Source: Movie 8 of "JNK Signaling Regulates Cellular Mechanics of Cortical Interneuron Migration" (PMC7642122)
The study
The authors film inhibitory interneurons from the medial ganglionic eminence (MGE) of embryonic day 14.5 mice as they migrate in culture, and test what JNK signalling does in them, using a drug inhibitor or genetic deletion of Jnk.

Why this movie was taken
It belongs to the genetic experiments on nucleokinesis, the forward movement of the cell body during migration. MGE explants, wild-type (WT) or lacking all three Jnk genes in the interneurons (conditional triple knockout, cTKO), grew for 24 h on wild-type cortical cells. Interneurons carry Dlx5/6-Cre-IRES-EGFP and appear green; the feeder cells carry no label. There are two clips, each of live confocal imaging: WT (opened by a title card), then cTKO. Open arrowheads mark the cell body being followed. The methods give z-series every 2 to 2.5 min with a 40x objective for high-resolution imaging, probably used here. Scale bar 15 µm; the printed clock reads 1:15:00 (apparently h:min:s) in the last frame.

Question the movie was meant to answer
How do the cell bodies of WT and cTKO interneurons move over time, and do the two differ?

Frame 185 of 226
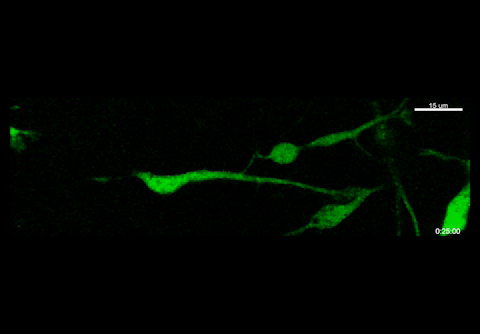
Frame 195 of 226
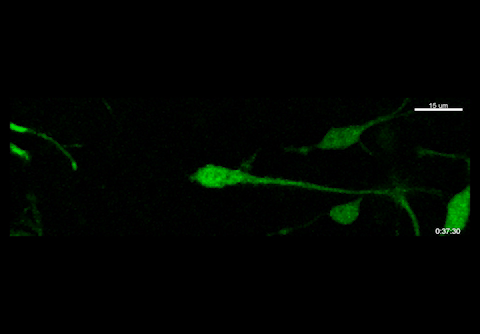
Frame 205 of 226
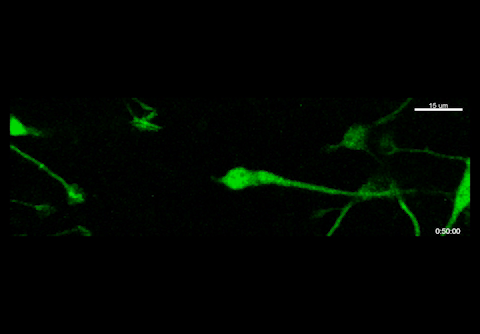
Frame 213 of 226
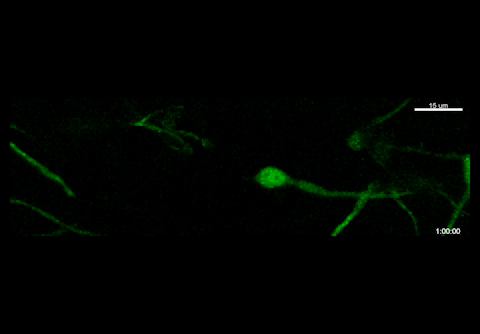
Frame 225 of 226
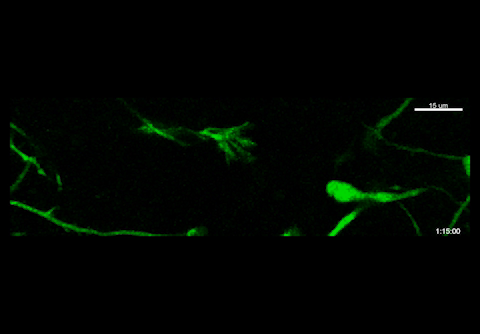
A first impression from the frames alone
The soma keeps jumping while its leading tip appears to stall, so the leading process shortens. By about 25 min the tip has reached the crossing with the lower cell's process. After that, the visible end moves little while the soma advances roughly 55 µm by scale-bar estimate. The process ahead of the soma shortens from about 65-70 µm to about 25-30 µm by 75 min. Nucleokinesis and tip extension are normally thought to stay roughly balanced. Here the soma may be consuming its own process, either because the tip is held at a contact or because JNK loss uncouples extension from soma advance. The WT tip left the field, so this movie offers no control. Overlapping processes make the true tip uncertain.

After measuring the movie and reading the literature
Neuron's tip did not stall; it went dim
The front end of one migrating JNK-deficient neuron seems to stop at a crossing with other cells, but a dim thin continuation, probably its own, runs on to the edge of the picture, and a control cell with normal JNK shortens its front process just as much during jumps.

Two tests that would settle this cannot be run: the strand described below cannot be assigned to one cell by colour, and the frame ends before the tip does. Everything concerns one cTKO cell.

A migrating cortical interneuron extends a leading process tipped by a growth cone, then moves its cell body forward in jumps. The first reader thought the tip stalled at a crossing from about 25 min while the soma kept jumping and consumed the process.

The soma part is right: about 57 µm in 50 min, not explained by drift. The stall is not supported. With contrast raised, the growth cone can be followed over the lower cell's process, past the vertical process at 30-32.5 min, and on to a bright cell at the right edge by about 42.5-45 min, at least 32 µm beyond its 25 min position. A thin strand then joins the bright process to the right edge. It is unbroken in 0 of 6 images before the growth cone arrives; of the 17 afterwards, it is unbroken in 11, has a 1-2 px gap in 3 and an 8-10 px gap in 3. Those three breaks, and a blurred body passing in four images, speak against certainty. Movie 7 clip 2 shows the same cell and the same strand, so it is not a second case.

Measured only to near the edge, the process is about 72 µm at 50 min and at least 41 µm at 75 min. The reported 25-30 µm is the bright part alone. Some late shortening may be real, but its size is unknown.

It would not need JNK loss. In Movie 5 a control cell falls from 73.4 to 41.5 µm in 16 min as its soma moves 29 µm and its tip hardly advances; an SP600125 cell falls from 84.9 to 48.2 µm with its tip nearly fixed; another cTKO cell keeps extending. The paper reports control processes with mean maximum 85 and mean minimum 37 µm, unchanged by the inhibitor, and Figs 3, 4, 5 and 1-1 plot no cTKO length or tip position. A review describes extension and soma movement as distinct alternating steps.

The strand's owner and any mechanism are inferred or untested. A hold beyond the right-hand cell after 45 min is possible.

Verdict: the stall at the crossing is most likely a visibility error, and the rest is ordinary saltatory migration. This one cell gives no evidence that JNK loss uncouples tip from soma.

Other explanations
1. The strand belongs to another GFP cell and the tip stopped near x 415: for, all interneurons are the same colour, and 3 of 17 images have 8-10 px breaks, at least 2 of them at x about 417-425; against, stepwise arrival from the left and continuous taper at 52.5-57.5 and 72.5-75 min. Seen: a strand; untested: its owner. About 12%.
2. Tip held by a contact: at the crossing, it passed both neighbours' processes within about 10 min, about 3% if ownership holds. A later hold at or beyond the right-hand cell (from 45 min) is cut off by the frame: cannot tell.
3. JNK loss uncouples extension from soma advance: a control cell shortens as much (73.4 to 41.5 µm); another cTKO cell extends; the paper finds no length change with SP600125. In its favour, one SP600125 cell went from 84.9 to 48.2 µm over about 88 min with the tip staying at x 266-288, but a drug is not the genotype and n = 1. No cTKO-versus-WT length comparison exists here. About 3%.
4. Drift, repeated or spliced frames: excluded; one dimmer image (frame 213) does not change the result.

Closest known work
PMC7642122 (source; passages and figures opened): nearest. Same cells; control leading processes vary from about 37 to 85 µm and JNK inhibitor does not change this. It does not give cTKO length or length around each jump.
PMC7490296 (review, passages opened): migrating neurons alternate leading-process extension and somal translocation as distinct steps, which implies changing length; not about JNK.
PMC4522564 (passages opened): MGE cells; saltatory steps of process elongation, stabilisation and organelle advance; no measure of shortening in the passages read.
PMC11790904 (opening of abstract only): leading-process extension raises membrane tension and leads to somal translocation.
Left as new: nothing established; only the untested hold beyond the frame.

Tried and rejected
Kymograph of the whole band: dominated by crossing neighbours, could not place the tip alone. Simple ridge brightness at 62.5-70 min: inflated by a blurred body. Automatic path at frame 203 jumped onto the vertical process (95.6 µm) and was discarded. My first by-eye control lengths (65 to 46 µm) were replaced by the automatic measurement (73.4 to 41.5 µm). That trace follows one of two branches and its tip jumps between them (for example 55.5 µm at frame 103, 67.8 at 107), and the first two images are cut short at 46.6-50.1 µm, so single values carry roughly 10 µm of uncertainty. Movie 6 lengths not measured because the process reaches the frame edge.

